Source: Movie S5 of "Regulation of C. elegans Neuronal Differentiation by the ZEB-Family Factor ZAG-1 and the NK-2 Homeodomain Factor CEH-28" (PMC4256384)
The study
The authors ask how two transcription factors, ZAG-1 and CEH-28, contribute to the differentiation of M4, a motor neuron of the pharynx (the feeding pump). They compare reporter expression and feeding movements in wild type and mutants. Two types of muscle contraction are scored: pumps (simultaneous contraction of the anterior and very posterior pharynx) and peristalsis (a wave-like contraction in the isthmus, the narrow central region, which carries food towards the intestine).

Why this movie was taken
It is the wild-type (N2) condition of a drug test. One L1 larva was treated with 5 mM arecoline, an acetylcholine receptor agonist used to stimulate the pharyngeal muscles directly. Single panel, greyscale transmitted light with a DIC-like appearance; no fluorescent marker, labels, clock or scale bar. Recorded at 25 frames/s and played at 1/5 speed (5 frames/s), so each frame should be about 40 ms; 81 frames, about 3 s. The moment of drug addition is not shown.

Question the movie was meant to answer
How do the pharyngeal muscles, including those of the isthmus, move in a wild-type larva exposed to arecoline?

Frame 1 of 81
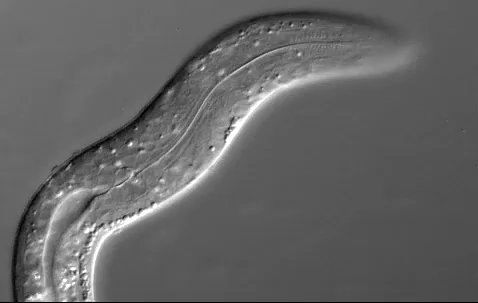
The pharynx is a muscular feeding tube whose radial muscle fibres pull a three-sided lumen open when they contract and let it close when they relax. Pumps draw in bacteria and move the grinder in the terminal bulb. Peristalsis carries a brief opening along the posterior isthmus to deliver food to that bulb. In other work, the MC neurons mainly set the pumping rate through acetylcholine, while M4 is needed for isthmus peristalsis. Arecoline should activate acetylcholine receptors, probably including muscarinic GAR-3 on the muscle itself, so it tests whether muscle can respond without normal M4 input. This wild-type larva, with M4 intact, sets the baseline for the mutants.

The head tapers out of focus, and faint cross-striations flanking the anterior lumen are probably the procorpus's radial muscle. The lumen runs back as a narrow, continuous line through the corpus and isthmus, so these muscles look largely relaxed, with no obvious wide opening. It becomes irregular where I place the terminal bulb, although the grinder is not clearly resolved. Behind it, granule-rich intestinal cells flank a broad, smooth space, probably an open intestinal lumen. One frame cannot separate a pause between contractions from sustained low activity, nor show whether arecoline has acted.

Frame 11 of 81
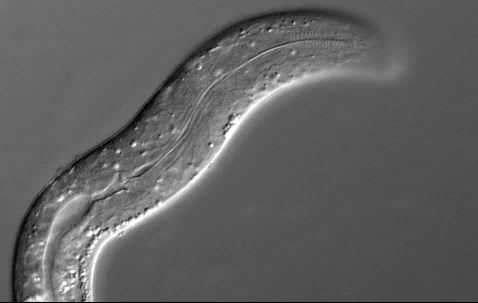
The pharynx has begun a pump in which the terminal bulb and corpus start together and isthmus muscle follows. By frame 6 the grinder plates have swung apart, which confirms where I placed the bulb, and the corpus lumen starts to change in that same frame. As the bulb's radial muscles shorten, they probably rotate the cuticular plates and pull open the lumen around them. The corpus is widest at frame 8 and a thin line again by frame 9, when the front isthmus has opened instead. That opening lies farther back by frame 10 and is already fading at frame 11.

A second, spindle-shaped opening appears just in front of the bulb at about frame 8 and enlarges through frame 11, while the stretch of isthmus between the two openings stays thin. The grinder is still displaced after roughly 200 ms, so the bulb outlasts the corpus, as it also does in the study's untreated larva. The front opening is what a normal pump produces. The rear one could be the start of peristalsis, or the bulb pulling its end of the isthmus open; outlasting the bulb's contraction would favour peristalsis.

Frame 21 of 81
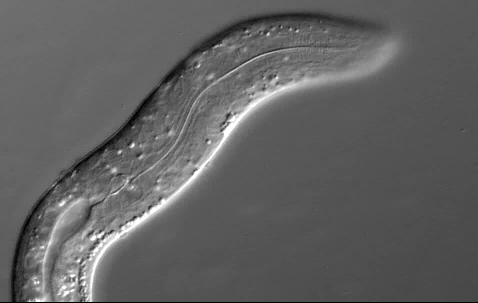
The posterior isthmus muscle completes a contraction that outlasts the bulb and ends from front to back, which favours true peristalsis. By frame 12 the terminal bulb has relaxed and its grinder plates have swung back together, while the corpus lumen stays narrow. Yet the isthmus lumen is open right up to the front of the bulb, and the opening has lengthened forward. Its front end then closes first, leaving a shorter gap ahead of the grinder that has nearly closed by frame 16, about 160 ms after the bulb relaxed.

Because this opening outlasts the bulb's contraction, it is unlikely to be only part of a pump. It did not arrive as one continuous wave from the corpus, however: it began beside the bulb, behind a stretch of isthmus that stayed thin. In other work the contraction travels from the centre of the isthmus to its rear [PMC6499512]; here the backward order is clear only in the closing, which would push food toward the grinder. M4 is intact, so its input and arecoline's direct action cannot be separated.

From frame 17 to 21 the pharynx rests with its lumen closed, so the drug is not holding these muscles in sustained contraction.

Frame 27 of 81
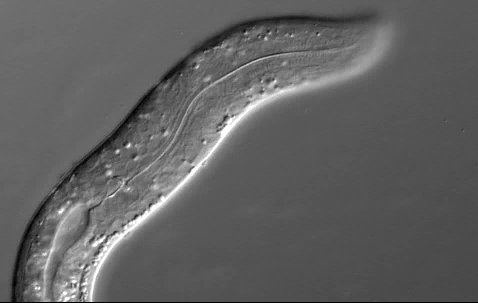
The pharynx stays at rest, extending the pause to about 440 ms since the isthmus closed at frame 16. The lumen remains a thin line from corpus to bulb and the grinder plates do not swing apart, so neither a pump nor a peristaltic wave occurs. In other work, well-fed adults on bacteria pump several times a second, so a gap this long would be slow by that standard, though L1 larvae under drug may differ.

Arecoline bathes the muscle continuously, yet the contractions seen so far are discrete. If the drug is acting, it probably raises excitability, while the muscle's own action potentials and repolarisation still set when each contraction starts and ends.

The head and neck shift slightly, probably through weak body-wall muscle activity, so the larva is not fully immobile. The front of the intestinal lumen becomes a little rounder as the body moves, which is more likely passive deformation than newly delivered food.

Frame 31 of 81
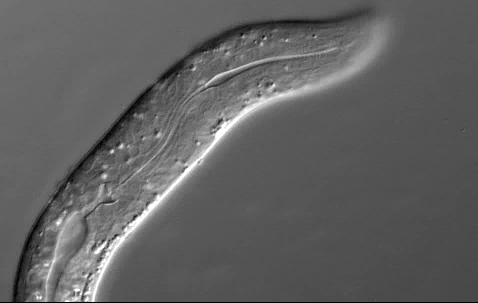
The pharynx ends its pause with a second pump, in which the terminal bulb and corpus again start together. The grinder plates begin to separate at frame 29 and are wide apart by frame 31. The corpus lumen starts to change at frame 29 too, is clearly wider at frame 30, and by frame 31 the opening extends well forward and ends bluntly where I place the front of the isthmus.

The isthmus lumen behind this point stays a thin line. Corpus and bulb muscles are thus contracting together while most of the isthmus remains relaxed, as expected of a pump. In normal feeding, this would suck fluid and bacteria into the corpus while the closed isthmus holds them back, though no particles are visible here.

Neither region leads by a full frame, so any difference is shorter than about 40 ms. That fits other work in which MC does not contact the bulb and electrical coupling carries excitation between the two [PMC6499512]. Roughly 0.9 s separates the two pump onsets, supporting discrete, repeated excitation rather than sustained contraction.

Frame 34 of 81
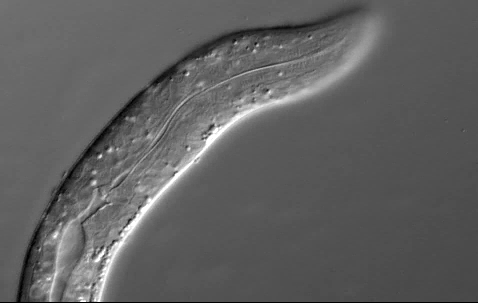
The corpus relaxes first, while the terminal bulb stays contracted and the opening moves into the isthmus. The corpus lumen, wide at frame 31, is already a thin line by frame 32, so its muscle relaxes within about 40 ms. In normal feeding, this fast closure expels fluid and leaves bacteria behind, though none are visible here. By frame 33 the front and middle isthmus look modestly wider.

The grinder plates remain displaced through frame 34, about 200 ms after they began to separate, and the lumen behind them is widening. Bulb muscle therefore again outlasts the corpus, as in the first pump.

A small spindle-shaped opening also appears just in front of the bulb at frame 33 and enlarges by frame 34, while the stretch ahead of it stays narrower. The posterior isthmus may be contracting locally, or the bulb may be pulling its end open. This gap argues against one smooth wave so far, so peristalsis remains unproven in this cycle.

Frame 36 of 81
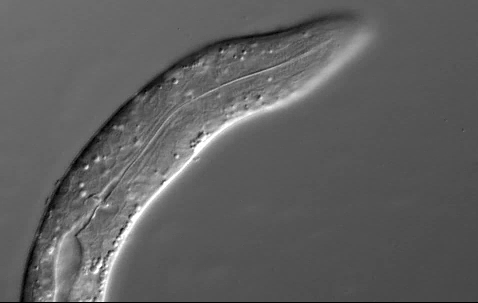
The terminal bulb relaxes within one frame while the posterior isthmus stays contracted, so the second cycle now resembles the first. By frame 35 the grinder plates have swung back together, about 240 ms after they began to separate, and the lumen behind them has narrowed. In normal feeding, this return stroke helps grind bacteria and pass debris to the intestine, but the intestinal lumen shows no clear delivery here.

The spindle-shaped opening in front of the bulb lengthens and persists through frame 36, its rear end reaching the grinder, while the corpus lumen remains a thin line. Because it outlasts the bulb's contraction, my suggestion that the bulb was merely pulling the isthmus open is weakened; posterior isthmus muscle is probably shortening actively. That favours a second peristalsis, coupled to the pump, although the opening still has to close from front to back. M4 input or arecoline acting on the muscle could each drive it.

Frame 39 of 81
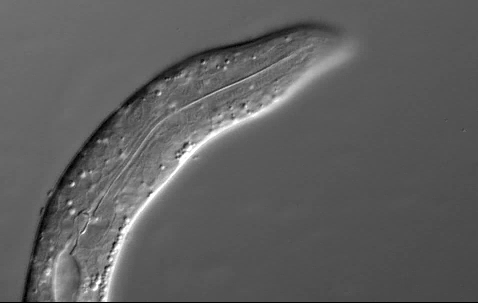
The posterior isthmus finishes its contraction and relaxes, which completes a second peristalsis. At frame 36 its lumen is open up to the grinder. The front of this opening then closes first, leaving a shorter gap just ahead of the bulb by frame 38 and only a thin line by frame 39. This roughly 120 ms front-to-back closure is what was missing. In normal feeding it would squeeze trapped food into the bulb, though no particles are visible here.

The grinder plates stay together and the corpus stays closed, so the isthmus muscle shuts down on its own schedule. Both pumps have now been followed by a peristalsis. In other work on feeding worms, only a minority of pumps are, so arecoline may be strengthening this coupling, though two cycles are few.

Behind the grinder, the passage to the intestine also narrows further, probably as the rear bulb and valve settle. The whole head slides backward, presumably through body-wall muscle activity.

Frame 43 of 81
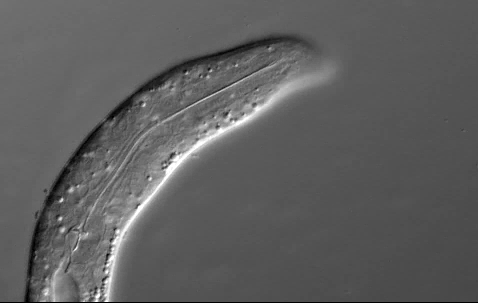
The pharyngeal muscles have returned to rest, and the larva's main activity is now movement of the body. For about 160 ms after the isthmus closed, the lumen stays a thin line from corpus to bulb and the grinder plates stay together, so neither a pump nor a further peristaltic wave starts. A second quiet interval after a completed pump and peristalsis supports discrete excitation, with the muscle recovering between cycles. It is still too short to show whether the rhythm is regular.

Body-wall muscles are probably driving the continued backward slide, because the head, pharynx and intestine retreat together past nearly stationary material outside the cuticle. The corpus lumen straightens as the head changes posture, but does not widen, which suggests passive bending rather than radial-muscle contraction. This could be ordinary reversal behaviour or an effect of arecoline outside the pharynx; without an untreated larva, the two cannot be separated.

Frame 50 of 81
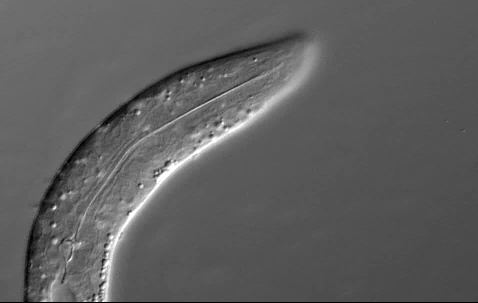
The pharynx stays at rest while the head muscles reposition the nose. Corpus and isthmus lumens remain thin lines and the grinder plates stay together through frame 50, so neither a pump nor a peristaltic wave has opened them for about 440 ms since the isthmus closed. That nearly matches the previous pause and fits a recovery period between discrete excitations.

The nose swings from the inner toward the outer side of the body bend, progressively over roughly 200 ms, as the backward slide of the body slows almost to a stop. Anterior body-wall muscle on the outer side is probably shortening while the opposite side relaxes. In other work, such head movements are made during foraging and are controlled separately from feeding; here the resting pharynx shows that the nose can move without a pump.

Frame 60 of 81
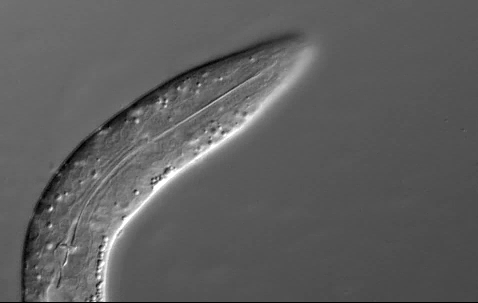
The pharynx completes a third pump, and a posterior isthmus contraction again outlasts it. The grinder plates separate at frame 51, when the corpus lumen also starts to change, so bulb and corpus again begin together. The corpus is clearly open by frame 52 and widest at frame 53, tapering to a closed isthmus behind it. By frame 55 its muscle has relaxed, while the bulb stays contracted and the front and middle isthmus have opened. A separate spindle-shaped opening has also formed just ahead of the bulb from about frame 54.

The bulb has relaxed by frame 57, yet the isthmus lumen just ahead of the grinder remains open through frame 58 and looks narrower by frame 60. This favours a third peristalsis, although final closure is not yet clear.

Pump onsets are so far about 0.92 and 0.88 s apart, but two intervals are too few to call a rhythm. Repeated pairing of pump and peristalsis strengthens the case for tight coupling in this larva, but with M4 intact it cannot be assigned to arecoline alone.

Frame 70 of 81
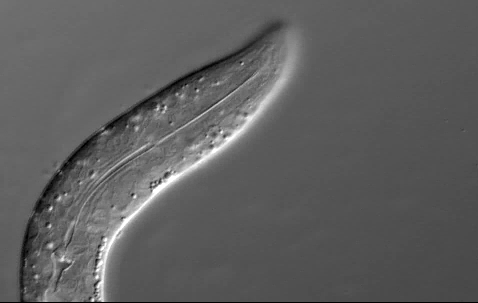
The pharynx finishes its third peristalsis and, after a shorter rest, fires a fourth pump. By frame 62 the isthmus lumen ahead of the grinder is a thin line, supplying the closure that was unclear, and the muscles stay relaxed through frame 65. At frame 66 the grinder plates begin to separate and the corpus lumen starts to change, so bulb and corpus begin together as in the earlier pumps. The corpus is widest at frame 68, with the isthmus closed behind it, and has relaxed by frame 70, while the bulb stays contracted and the front isthmus widens. A spindle-shaped opening has also appeared just ahead of the bulb by frame 70, as in earlier cycles, but it would have to outlast the bulb to count as peristalsis.

Corpus peaks were about 0.9 s apart, but this one follows after 0.6 s, so the pumps are not evenly spaced. The rest shortened while the contraction sequence kept its order, so excitation timing probably varies independently of the motor pattern. Head muscles also swing the nose outward again, spanning both rest and pump.

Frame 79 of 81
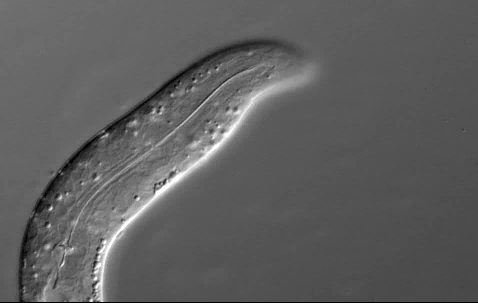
The fourth pump is also followed by peristalsis, so the shorter rest before it did not break the coupling. The terminal bulb is still contracted at frame 71 and has relaxed by frame 72, when its grinder plates are back together. The posterior isthmus lumen stays open ahead of the grinder at that point. Its front part then narrows first, by about frame 75, and the part next to the grinder is a thin line by about frame 77, so this opening too closes from front to back. All four pumps have thus been paired with a late isthmus contraction, making chance pairing less likely in this larva. Arecoline probably promotes this, but intact M4 may contribute.

The corpus stays closed while the nose swings steadily toward the inner side of the body bend over roughly 300 ms, reversing its earlier outward swing. Inner-side head muscle is probably shortening as the opposite side relaxes. The corpus lumen curves with the head without widening, so this is passive bending, not another pump.

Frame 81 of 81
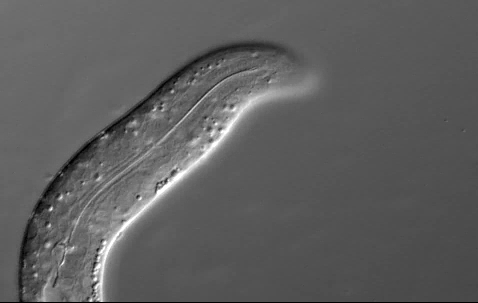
The pharynx ends the movie at rest while head muscles keep bending the nose toward the inner side of the body curve. Over these 80 ms the corpus lumen curves more sharply but stays a thin line, so the pharynx is bending passively. The isthmus also stays closed and the grinder plates together, supporting completion of the fourth cycle.

In about 3 s, this wild-type larva made four discrete pumps, each apparently followed by a posterior isthmus contraction, and relaxed between them. Its isthmus muscle can therefore contract and recover repeatedly in arecoline, probably because the drug raises excitability while the muscle's own electrical activity times each contraction. How much M4 contributes remains unknown. Similar peristalses in drug-treated mutants would suggest that their isthmus muscle still works and that the defect lies in M4 signalling; untreated larvae would be needed to show what arecoline adds.

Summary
The pharynx feeds by contracting radial muscles that pull its lumen open. Pumps open the corpus and move the terminal bulb's grinder, and peristalsis serves the posterior isthmus. Over about 3.2 s this larva made four pumps, each followed by a late isthmus contraction. Bulb and corpus began together, within one 40 ms frame. The corpus opened widest at about 0.28, 1.20, 2.08 and 2.68 s and relaxed within about 40–80 ms, while the bulb stayed contracted for about 240 ms in every pump. The front isthmus opened as the corpus closed. A separate opening formed just ahead of the bulb, outlasted the bulb's contraction, and closed from front to back by about 0.60, 1.52, 2.40 and 3.04 s. Between cycles the whole lumen was a thin line, as in frames 27 and 81. Arecoline probably raises muscle excitability while the muscle's own action potentials time each contraction, though M4 may also contribute. Body-wall muscles slid the larva backward until about frame 50 and swung its nose throughout, bending the pharynx passively.

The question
The movie answers how the muscles move, but not alone what arecoline adds. Corpus and bulb contract together, the front isthmus follows, and posterior isthmus muscle relaxes last. The second cycle shows this best: pump from frame 29, isthmus opening at frames 32–36, front-to-back closure at frames 36–39. The first (frames 6–16), third (frames 51–62) and fourth (frames 66–77) agree. The isthmus therefore contracts repeatedly without staying contracted. This larva has intact M4, and drug addition is not shown. The study's companion movies help: only one of five pumps in an untreated larva, and one of three with serotonin, is followed by peristalsis, whereas both pumps of a *zag-1* mutant in arecoline are. That suggests the drug can drive isthmus muscle without normal M4 function, as it does in mutants unable to make acetylcholine [PMC6499512]. Each condition is still one short movie.

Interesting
1. Every pump was paired with a posterior isthmus contraction, even after a shortened rest (0.6 s between corpus peaks instead of 0.9 s). In feeding worms about one pump in four is [PMC4791602]. The larva also pumped more slowly than the untreated one, whose pumps came about 0.4 s apart, so the drug seems to tighten coupling without speeding pumping. Confidence is moderate, with four cycles. Test: score many larvae across doses, with and without M4 ablation.

2. The posterior isthmus opened as a separate spot beside the bulb, with the stretch ahead of it thin, and stayed open for roughly 250–300 ms. In the serotonin-treated larva one opening slid backward and lasted about half as long there. A drug reaching receptors all along the muscle might start contraction without M4's timing, and excess GAR-3 activation prolongs peristalsis in other mutants [PMC6499512]. The pattern is fairly certain, the cause a guess. Test: image isthmus calcium in arecoline, with and without *gar-3*.

3. The bulb outlasted the corpus in all four pumps. The untreated larva shows the same order, so it is probably normal rather than a drug effect. Corpus relaxation may be hastened by M3, the glutamatergic neuron known to shorten pumps. Test: faster imaging with electrical recording, and *avr-15* mutants, which lack a glutamate receptor used by M3.

